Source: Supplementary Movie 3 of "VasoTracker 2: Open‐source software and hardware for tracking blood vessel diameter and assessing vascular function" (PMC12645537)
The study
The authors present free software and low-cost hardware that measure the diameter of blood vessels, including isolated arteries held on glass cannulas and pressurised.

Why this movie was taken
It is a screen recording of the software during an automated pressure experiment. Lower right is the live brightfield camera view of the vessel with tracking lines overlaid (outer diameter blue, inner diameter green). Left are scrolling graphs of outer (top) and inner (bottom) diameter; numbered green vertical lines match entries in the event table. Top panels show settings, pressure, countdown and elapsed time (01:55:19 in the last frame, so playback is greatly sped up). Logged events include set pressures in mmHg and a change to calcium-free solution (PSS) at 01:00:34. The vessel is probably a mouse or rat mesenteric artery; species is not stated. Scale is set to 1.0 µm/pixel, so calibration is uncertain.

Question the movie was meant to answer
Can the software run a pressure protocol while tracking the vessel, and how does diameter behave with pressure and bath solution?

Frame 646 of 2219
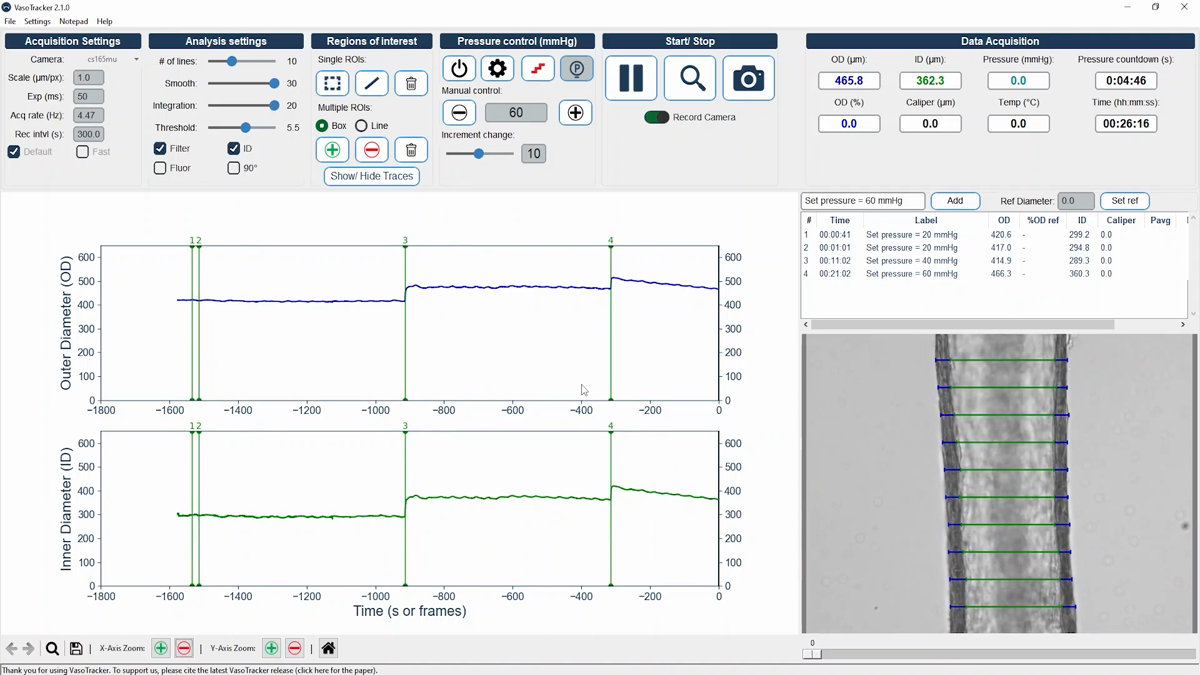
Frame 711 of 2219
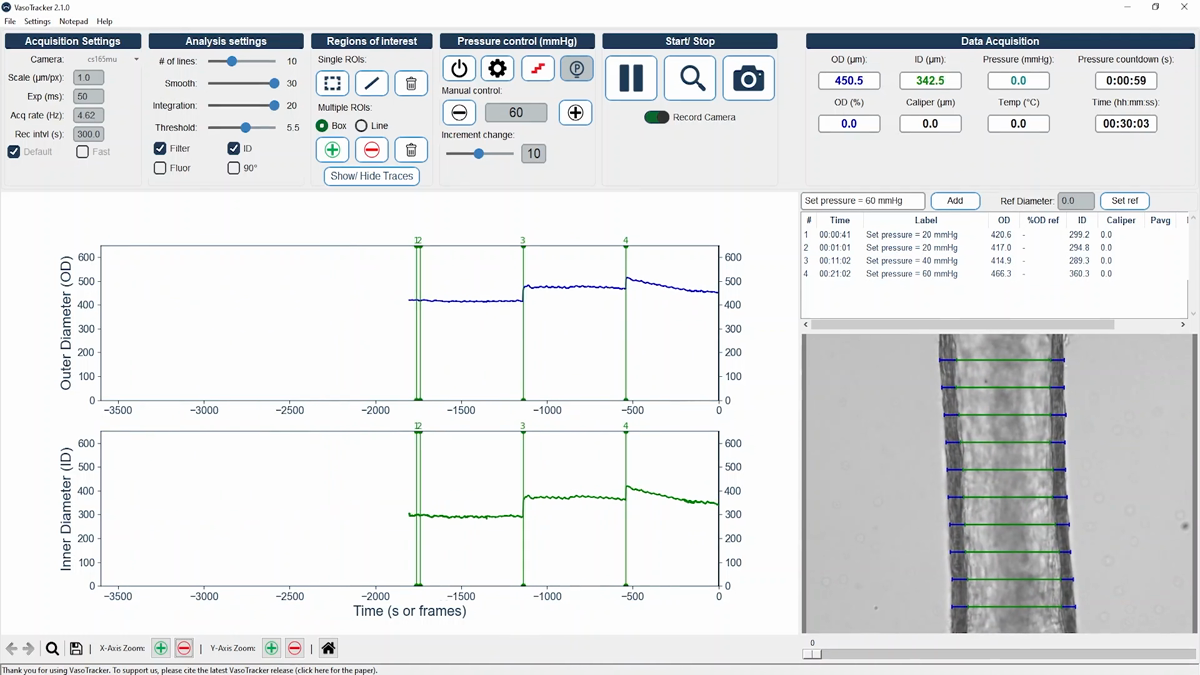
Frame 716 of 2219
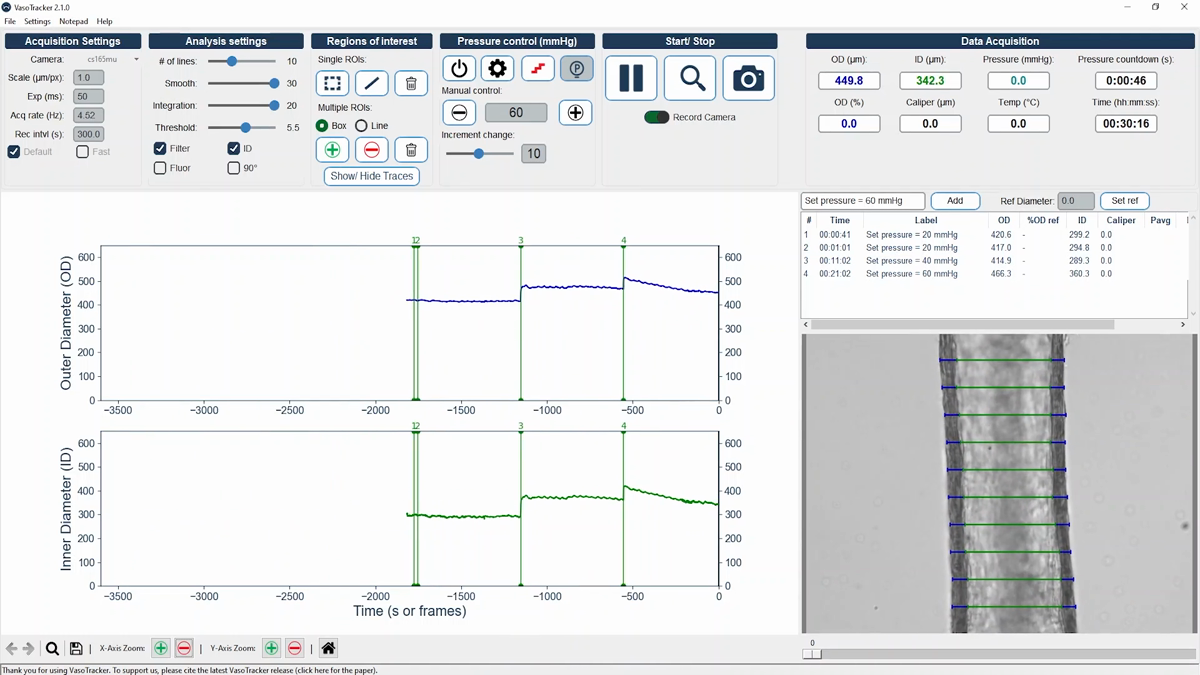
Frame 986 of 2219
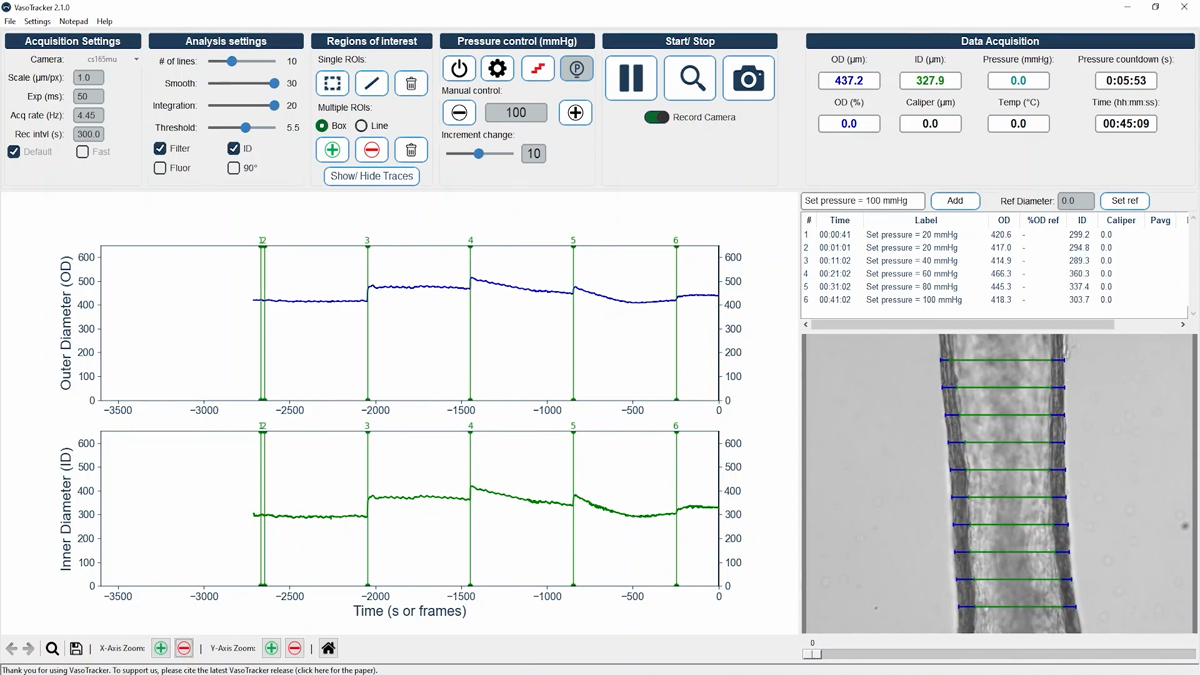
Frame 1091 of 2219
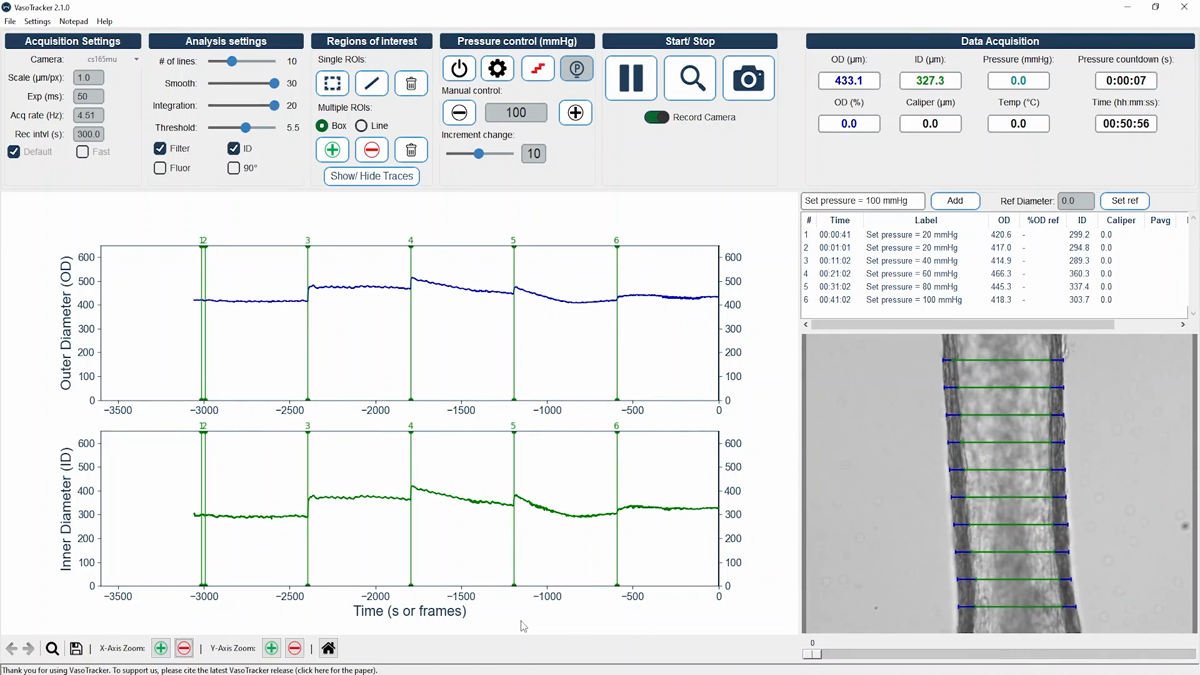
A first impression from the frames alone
Smooth muscle tone appears to erase a passive taper, making the artery nearly uniform along its length. Seen: without calcium the two ends distend unequally. By rough readings of the outer tracking lines, the upper end is about 10% wider than the lower at 40 and 60 mmHg and about 7% wider at 80. Late in the calcium-containing 60 and 80 mmHg holds, the two ends are equal within my reading error of about 2%. The wider end must therefore have constricted more: to roughly 77% against 84% of its calcium-free outer width at 60 mmHg, and 68% against 73% at 80. Part of the taper is back at 100 mmHg, where overall tone also stops overcoming the load. Known: by Laplace's law a wider region of similar wall area carries more wall stress. Inference: each stretch of muscle may set its own force from local stress or strain, so local feedback evens out the calibre. The notes mention unequal passive widening but not that tone cancels it.

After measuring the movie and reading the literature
Muscle tone matches artery ends, leaves a waist
In the one artery filmed, the two ends of the view become about equally wide when the muscle contracts at three of four compared pressures, but a waist lies between them, and the cause of the uneven narrowing is untested.

First the limits: this is one artery, its ties are out of view, and local wall stress could not be measured. Cause and mechanism are therefore untested.

The first reader saw that a taper present without calcium disappears with muscle tone. The end-to-end part is right. With edges measured independently and tilt corrected, the top is 10% wider than the bottom without calcium at 40 and 60 mmHg and 7.6% wider at 80. With calcium the ratio is lower at all four pressures compared and about 1.01 at three of them; at 40 mmHg it is still 1.057. Sliding of the wall under the lines does not explain it in a shift test.

'Nearly uniform' is not right. A waist lies between the ends. At 80 mmHg lines 1, 7 and 10 measure 116, 107 and 114 px. Variation along the vessel falls with tone at 40 and 60 mmHg but rises at 80 (0.021 to 0.028), in unfitted edges and in the software's lines.

Two tests bear on local stress feedback. At matched width, the passive vessel has already lost much of its taper: 1.041 against 1.006 active at 60 mmHg, and no difference at 40 (interpolated). Roughly 3.5 points at 60 mmHg still need uneven contraction. Within lines 1 to 7, wider lines constrict less at three of three pressures, opposite to the prediction, though weakly at 60 and in neighbouring, dependent lines. Over all ten lines the sign favours feedback at 40 and 60, and this comes from the last few lines.

Those last lines behave differently. The lowest distends 15% against 22% from 20 to 40 mmHg without calcium, gives the smallest fast response of four lines in five of five pressure changes with calcium, and is least constricted at three of three pressures. A nearby tie could do this, but it is not simply stiffer: from 60 to 80 mmHg without calcium it distends more than the top (about 5% against 3%). A lower end that distends later, plus uneven tone, fits best; I put the first at about even odds.

A second artery, in both other movies, keeps its taper when contracted (1.07 and 1.08 in s004; 1.05 and 1.05 in s001). The protocol differs, so this is a weak control.

The paper plots averaged traces only. The nearest work I opened maps diameter along one artery during dilation; what remains new is an active-passive taper comparison in one vessel. Low interest.

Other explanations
1. Local Laplace feedback evening out calibre (about 10%). For: at all 3 pressures the top constricts more than the bottom, and variation falls at 2 of 3. Against: over lines 1-7 wider lines are LESS constricted at 3 of 3 pressures (rank correlation of passive width with active/passive ratio, unfitted edges +0.79, +0.36, +0.89; software lines +0.75, +0.67, +0.75), opposite to the prediction. Caution: seven neighbouring lines in one vessel are not independent, and the 60 mmHg value is weak. Over all 10 lines the sign is as feedback predicts at 40 and 60 (-0.18, -0.54) and absent at 80 (+0.12).
2. Uneven intrinsic tone, strongest mid-segment (muscle content, dissection injury), about 35%. For: the waist and the residue at matched width. Against: nothing direct; untested.
3. Tilt (under 3%): axis at most 6.3 degrees, changes the ratio by at most 0.006.
4. Different wall under fixed lines (under 5%): landmarks move roughly 6-18 px by eye; shifting the profile 6 or 12 px leaves the pattern. Patch tracking failed, so this was not measured.
5. Tracker error (under 2%): two methods agree.

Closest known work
Nearest: PMC6393368 (original VasoTracker; opened, passages). Same: diameter of every scan line along one artery, shown as heat maps. Differs: propagated dilation; in the passages read there is no comparison of active with passive taper. What is left as new is only that comparison, in one vessel.
PMC8339585 (myogenic tone review; opened, passages). Same: Laplace wall stress as candidate stimulus. Differs: nothing on variation along one segment in passages read.
PMC3908953 (small artery model; opened, passages). Same: tone driven by wall stress. Differs: no axial profile in passages read.
PMC6169741 (abstract only, not opened): conducted constriction along 3 mm mesenteric arteries.
Seven searches of titles and abstracts found no direct match, which is weak evidence of absence.

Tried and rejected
First edge detection failed at the right margin, replaced in a check. Two axial patch-tracking attempts drifted or lost correlation and are not used. Wall area from inner lines was too noisy for local stress. My own first reading, a lower end that is stiffer and moves less throughout, was weakened by the step-by-step passive strain: it distends more, not less, from 60 to 80 mmHg. My wording that waist depth grows with pressure was dropped, since it shrinks late at 100 mmHg.

